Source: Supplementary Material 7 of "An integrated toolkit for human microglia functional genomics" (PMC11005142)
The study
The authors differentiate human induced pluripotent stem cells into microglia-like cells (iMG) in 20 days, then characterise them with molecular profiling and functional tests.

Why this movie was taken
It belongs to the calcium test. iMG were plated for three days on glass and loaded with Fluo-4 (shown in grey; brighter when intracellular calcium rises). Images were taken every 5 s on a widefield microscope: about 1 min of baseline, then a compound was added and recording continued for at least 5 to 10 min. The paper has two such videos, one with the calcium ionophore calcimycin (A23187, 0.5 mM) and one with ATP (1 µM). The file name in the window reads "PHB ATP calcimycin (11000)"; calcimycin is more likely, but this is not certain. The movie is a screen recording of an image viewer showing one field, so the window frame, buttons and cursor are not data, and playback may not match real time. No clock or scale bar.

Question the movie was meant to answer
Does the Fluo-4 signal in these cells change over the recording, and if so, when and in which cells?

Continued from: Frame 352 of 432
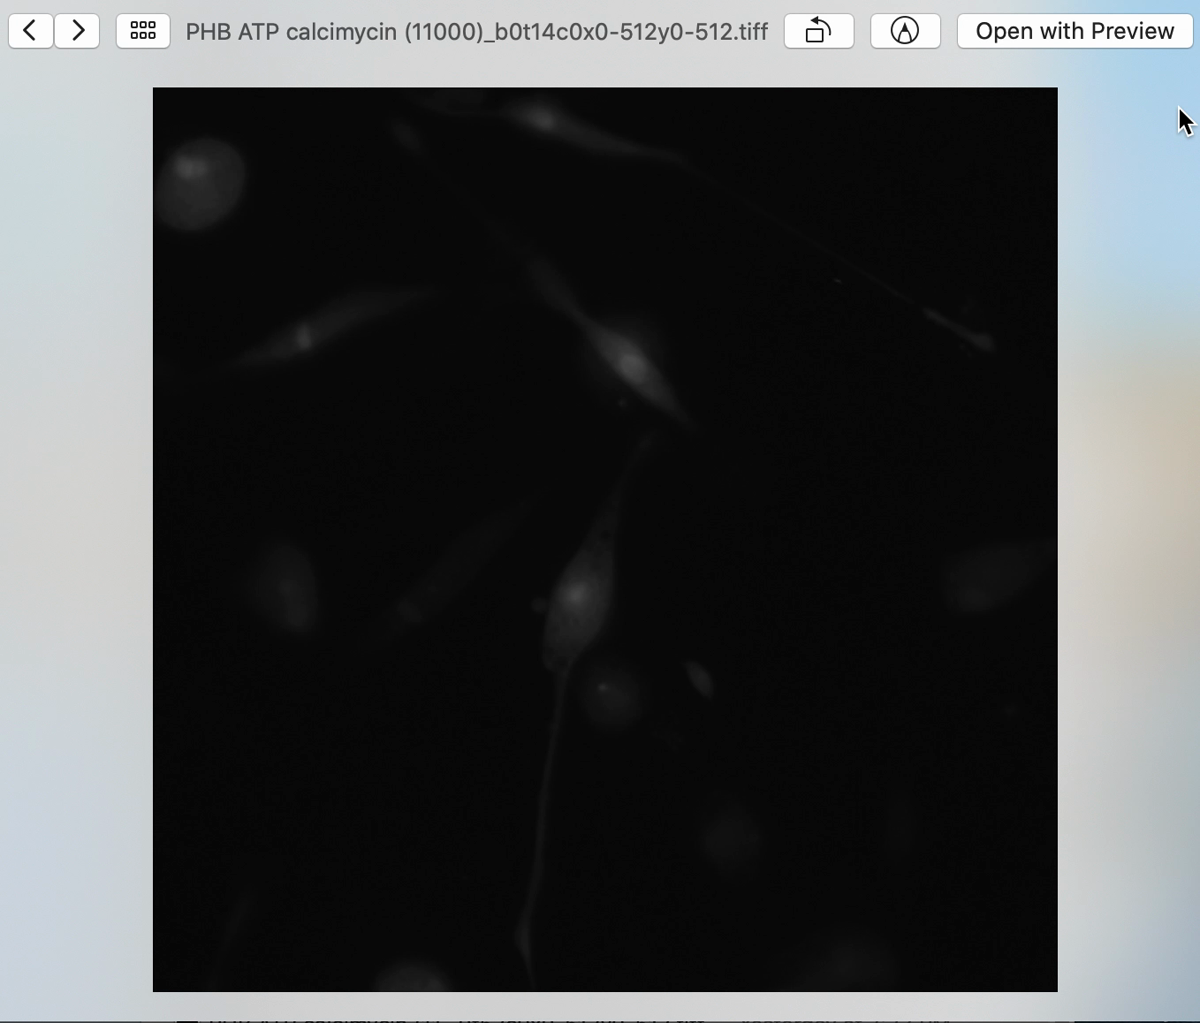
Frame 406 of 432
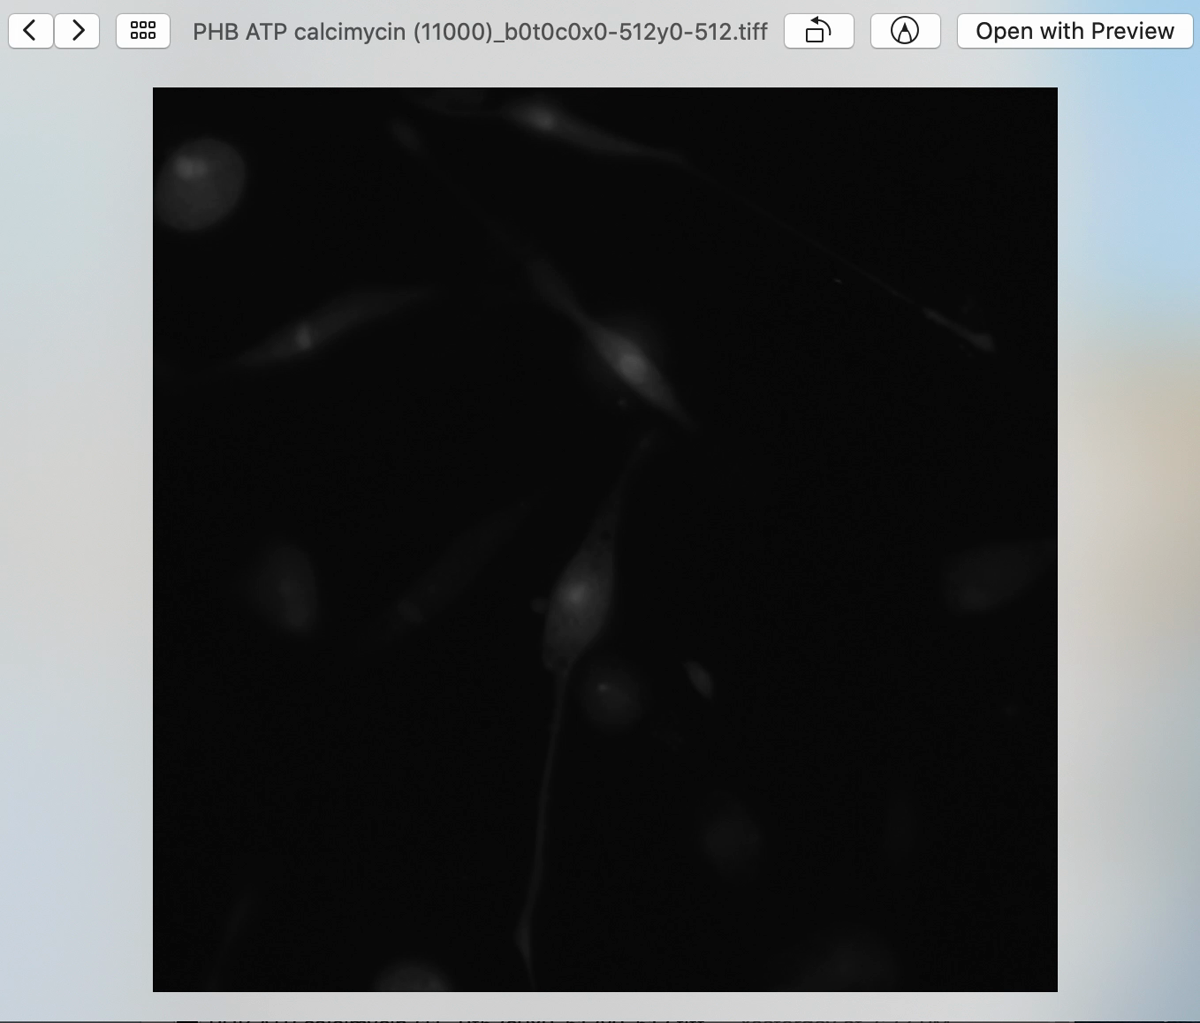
The microglia are at their starting calcium level again, because the viewer now shows t0, the first image of the recording. Fluo-4 is low and unchanged in every soma and process, as expected from one still image, so this stretch says nothing about recovery.

It does give a clean reference. Against t0, the t14 image shown just before had only the upper-centre cell, the long-process soma and the lower-edge rounded cell clearly above their start. Those cells crept up during the baseline minute, and a slow change in dye, light stress or cell shape could explain that. The large, shared rise came later, between about t15 and t20, and then kept building.

What stands is a two-part response: a steep start in nearly all cells within about 20 s, then a slower climb through t58, during which two long processes beaded and one lost its dye. That fits calcimycin loading soon after the nominal time of addition.

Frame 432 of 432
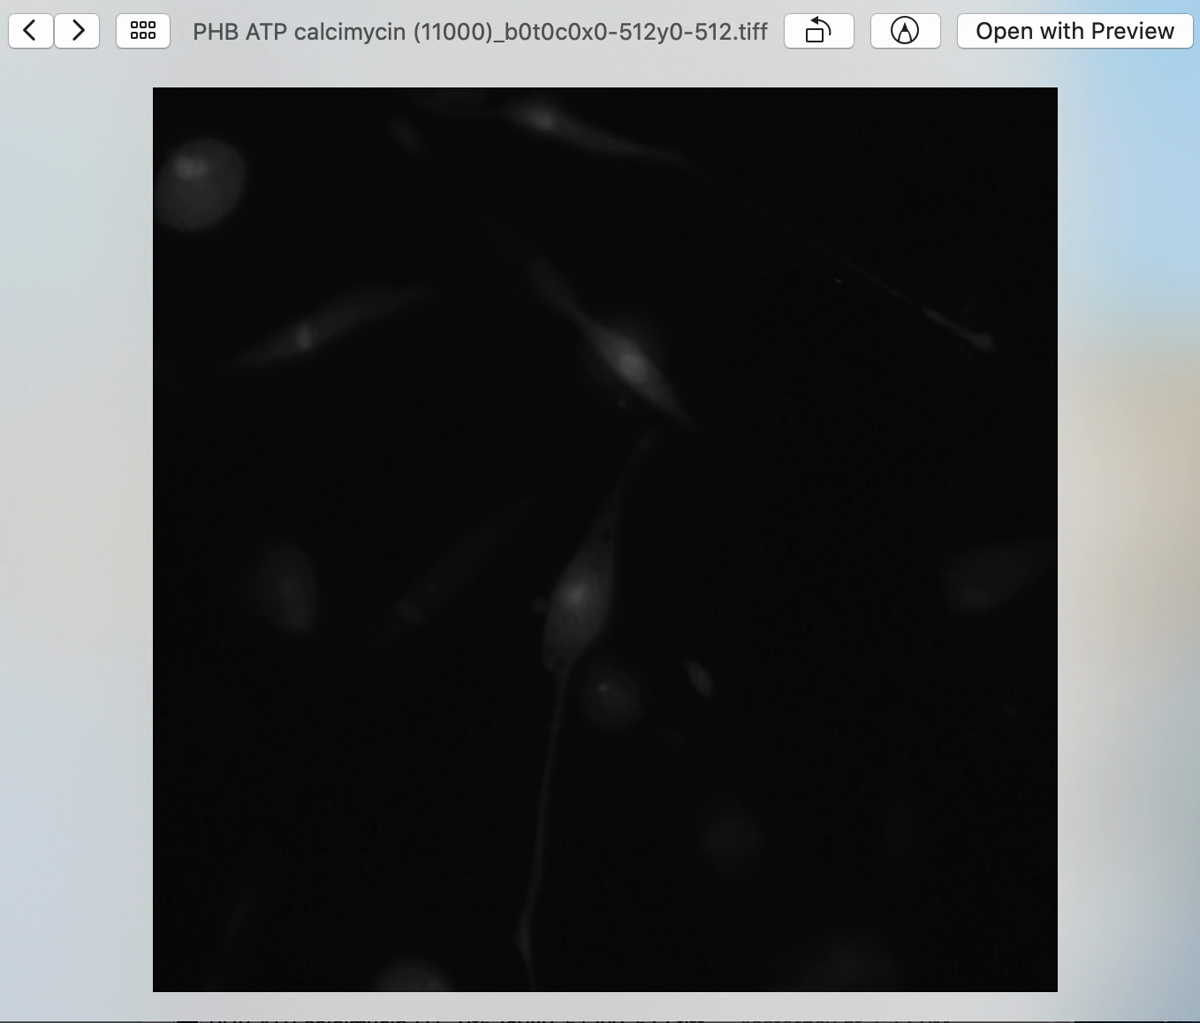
The microglia do not change here, because the viewer still shows t0: Fluo-4 keeps the same low level in every soma, and the long-process cell keeps its smooth, intact lower process. The movie therefore ends on resting cells, with calcium presumably held low by the pumps, and not on cells that have recovered.

For the question asked, Fluo-4 does rise in nearly all cells between t0 and t58. The rise starts steeply at about t15 to t20, staggered by some 10 to 20 s between cells, and then climbs without returning. That favours lasting calcium entry through calcimycin over a receptor response to ATP, but the compound and its exact time of addition are not marked. Two long processes beaded during the climb and one then lost its signal, so calcium overload is a plausible cause of that damage but not a demonstrated one. No image after t58 was shown, so whether the other cells would clear the calcium or follow it is unknown.

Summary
Microglia keep cytosolic calcium low by pumping it outward and into the ER. Calcimycin carries calcium down that gradient without receptors, while ATP opens it through P2 receptors. Through t12 (about 60 s at 5 s per image) most cells stay near their starting Fluo-4 signal, though the upper-centre, long-process and lower-edge rounded cells creep up. From about t15 to t20 (75 to 100 s), nearly all cells rise steeply, with starts staggered by 10 to 20 s. The dim spindle cell and two others dip slightly by about t28 and then rise again. Most cells climb until t58 (about 290 s), the last new image, without recovery. Both long processes, smooth at about t32, bead from about t39 (195 s). The lower process of the long-process cell rounds into separate beads and loses its signal between t54 and t58, while its soma stays bright. The closing frames return briefly to t14 and then to t0; they show no recovery.

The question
Yes. Fluo-4 rises in essentially every cell body, by about two- to fivefold on the displayed signal in most. Frames 109, 141, 206 and 344 (t12, t19, t32, t58) show it best. The rounded corner cell gains least, about 2.3-fold; the upper-centre, left rounded and dim spindle cells gain about four- to fivefold. Outlines hardly move and the background barely changes, so focus or exposure cannot explain it. The start, soon after the nominal minute of baseline, fits addition at about 60 s, but addition is not marked. A sustained climb favours calcimycin over ATP without proving it: iPSC-derived microglia also sustain calcium after an early peak when given purinergic agonists (PMC12424127). In the companion movie, three cells brighten from the first image, so part of the slow climb may not come from the compound.

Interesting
1. Two long processes bead about a minute and a half after calcium rises, and one then loses its dye. In nerve axons, calpain inhibition prevents calcium-driven swelling and breakage (PMC7614209), so calcium may break down the cytoskeleton here too; osmotic or light damage could do the same. Beading is nearly certain, its cause is not. Test with vehicle and illumination controls, calcium-free medium or calpain inhibition, alongside a membrane-integrity dye.

2. Cells differ in timing and shape of response. Some rise early and slow, some dip before a second climb, and the upper-left spindle cell pauses near t35 and then climbs again. Pump capacity, store content or dye loading may differ between microglial states. Confidence is high for the difference and low for its cause. Test with a ratiometric dye, ionophore/EGTA calibration, ER depletion beforehand, and later staining for viability and microglial markers.

3. The fine process tip of the upper cell rises sharply at t17 while its cell body lags. Its large surface for its volume would speed entry, if entry dominates. Confidence is moderate. Test with faster imaging and with external calcium removed.

